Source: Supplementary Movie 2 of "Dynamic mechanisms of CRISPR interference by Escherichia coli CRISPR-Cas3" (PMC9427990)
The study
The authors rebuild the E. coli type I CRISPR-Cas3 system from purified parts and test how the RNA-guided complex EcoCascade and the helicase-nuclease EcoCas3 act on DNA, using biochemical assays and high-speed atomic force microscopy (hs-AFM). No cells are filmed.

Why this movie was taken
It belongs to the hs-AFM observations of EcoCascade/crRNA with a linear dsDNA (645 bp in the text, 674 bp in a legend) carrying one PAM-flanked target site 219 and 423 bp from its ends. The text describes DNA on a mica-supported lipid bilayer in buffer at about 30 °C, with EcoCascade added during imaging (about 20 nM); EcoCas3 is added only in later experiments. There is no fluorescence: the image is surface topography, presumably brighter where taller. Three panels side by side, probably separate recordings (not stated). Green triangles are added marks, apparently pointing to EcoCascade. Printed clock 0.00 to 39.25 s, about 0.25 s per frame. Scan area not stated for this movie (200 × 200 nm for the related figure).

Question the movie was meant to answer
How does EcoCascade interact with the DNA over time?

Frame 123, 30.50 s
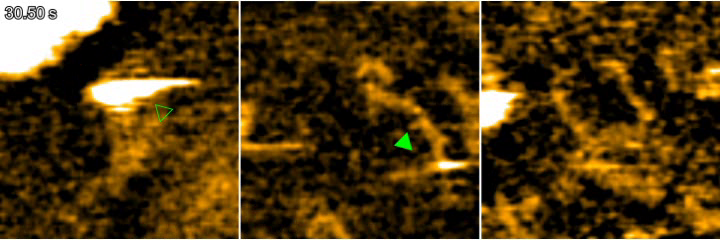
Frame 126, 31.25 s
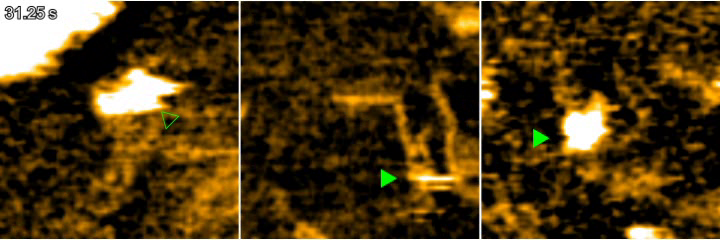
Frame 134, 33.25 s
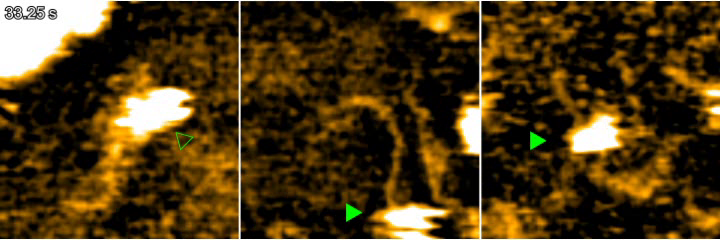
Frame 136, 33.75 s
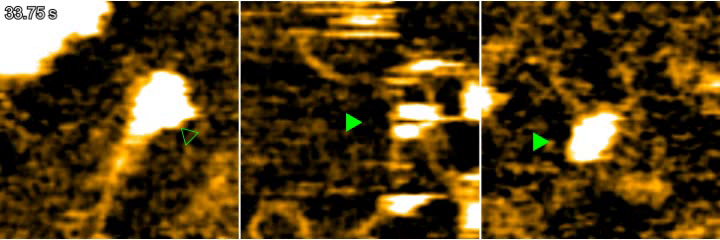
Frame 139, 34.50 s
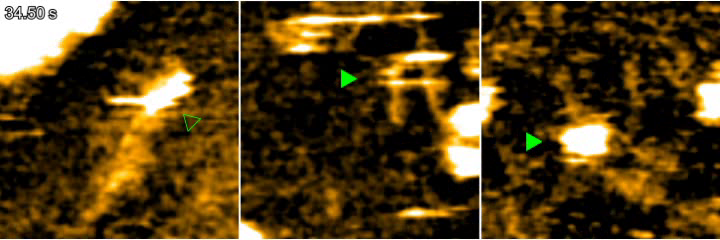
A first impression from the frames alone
EcoCascade repeatedly sits at a four-armed DNA junction, as if holding two duplexes. Seen: at 30.25 s (frame 122) tall material lies where the long DNA, the upper part of the neighbour and at least one curved lower arm meet. Both strands lead into tall material at 33.25-33.50 s. At 35.50-35.75 s two arms lie above and two below a compact body. Between these times the strands part or the signal thins, so the junction seems to re-form. Known: Cascade has positively charged surfaces and makes weak non-specific DNA contacts. Inference: one complex could hold a second duplex while searching, which would allow direct transfer between DNAs without release into solution. Two complexes, or protein resting on a simple DNA crossing, would look similar.

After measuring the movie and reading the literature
CRISPR complex sitting where two DNAs meet
In 2 clear and 2 probable frames of 23, from one pair of DNAs, a CRISPR complex lies where the two DNAs meet, but the same DNAs already crossed before any protein was marked, so the movie does not show that the complex holds both.

EcoCascade must find one short sequence among much other DNA. If one complex could hold two duplexes, it might step between them without letting go. The deciding tests are missing: heights are clipped, no blind contact count was made, and transfer was not assayed.

The picture itself is rarer than first described. Of frames 122-144, two (143, 144) show two arms above and two below a compact body, and two (129, 130) come close, so four of 23 in at most two episodes of one DNA pair. Frame 122 is a streak reaching the panel edge, and in frames 133-135 the lower arms would lie outside the image. From frame 145 the panel is a frozen still.

The same two DNAs crossed before any protein was marked: roughly 7 to 11 of 89 frames show an X or Y with a tail and no tall body, by eye. Some tails are hazy, so this is not an exact match, but no excess of junctions with protein is shown.

The geometry mostly fits one target-bound complex. In frames 143-144 the upper-left and lower-left arms add up to about 196-205 nm, near the bare long DNA here and the paper's 216 +/- 17 nm. The authors mark the body as target-bound, and its area lies in the range seen before the junction. Other measurements disagree. The body lies at 59-63% of the contour in frames 97, 99, 143 and 144, below the published 67 +/- 3%. The frame 129 trace is too short (164 nm). A different pairing of arms is possible. The short arm changes side between frames 97-99 and 143-144, and a marked body visits the neighbour at 114-115. Several frames show more than one tall body. The same complex throughout is therefore not proven; with non-target stays of 0.23 and 1.04 s and 0.25 s frames, release and rebinding are possible.

None of five other movies gave a clear repeat; only Movie 1 is the same experiment without Cas3. In Movie 3 a neighbour's end lies at a bound complex for about 7 s and leaves without transfer.

The parts of the paper I read do not discuss a second DNA. The nearest paper opened, on Cascade search, leaves intersegmental jumps out; a preprint proposes them for Cas13 on RNA. Chance overlap at a bound complex is the most likely reading (about 65%), two complexes next (20%); holding both duplexes is not excluded but untested.

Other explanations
1. One complex holds both duplexes (first reader), about 10%. For: body at the meeting point in 2 clear and 2 probable of 23 frames; a marked body on the neighbour at 114-115 and back on the long DNA at 116-119. Against: crossings without marked protein; 0 of 5 other movies; 0.25 s frames cannot separate direct transfer from release and rebinding, and published non-target lifetimes are 0.23 and 1.04 s.
2. Two or more complexes, about 20%. For: about 20 nM protein (movie background); more than one tall body in 5 of 23 or so frames (121, 124, 127, 136, 137); merging bodies in Movie 5, with Cas3. Against: area in frame 144 (1276 px) fits one, but clipping means two cannot be excluded.
3. Tip or scan artefact as the main cause, about 5%. For: streaks along the fast-scan axis, one-line bodies, the streak in frame 122; strong tapping removes complexes in Movie 4. Against: compact bodies many lines tall in 129-130 and 143-144.

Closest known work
Nearest opened: PMC10281945 (passages): Type I Cascade searches by 3D plus limited 1D diffusion on stretched DNA, and says its model leaves out intersegmental jumps. Same kind of complex and question; no two-DNA contact. Left as new: only an untested suggestion that EcoCascade can touch two duplexes.
PMC13307933 (preprint, passages): proposes intersegmental transfer by Cas13 on RNA through non-specific patches. Same idea, different enzyme and polymer.
PMC5681550 (passages): HS-AFM of Cas9 on a lipid bilayer; brief non-target binding, possible tip-aided release; no second DNA in the passages read.
PMC8745619 (not opened, search opening): SfiI, an enzyme that bridges two DNA sites.
PMC7037437 (not opened, search opening): review including intersegmental transfer by p53.

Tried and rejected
Frame difference: freezes in the middle panel from frame 145 and right panel from 141. Saturated area: cannot separate one complex from two, because of clipping and edge merging. Contour tracing with hand-set points: fits one long DNA in 143-144 but not in 129; the position is below 67% in 97, 99, 143 and 144; paths inside the body are arbitrary. Protein-free crossings: counted by eye only, not blind. Repeat search: 0 of 5 movies. Not possible here: volume, blind contact statistics, competitor or two-colour tests.

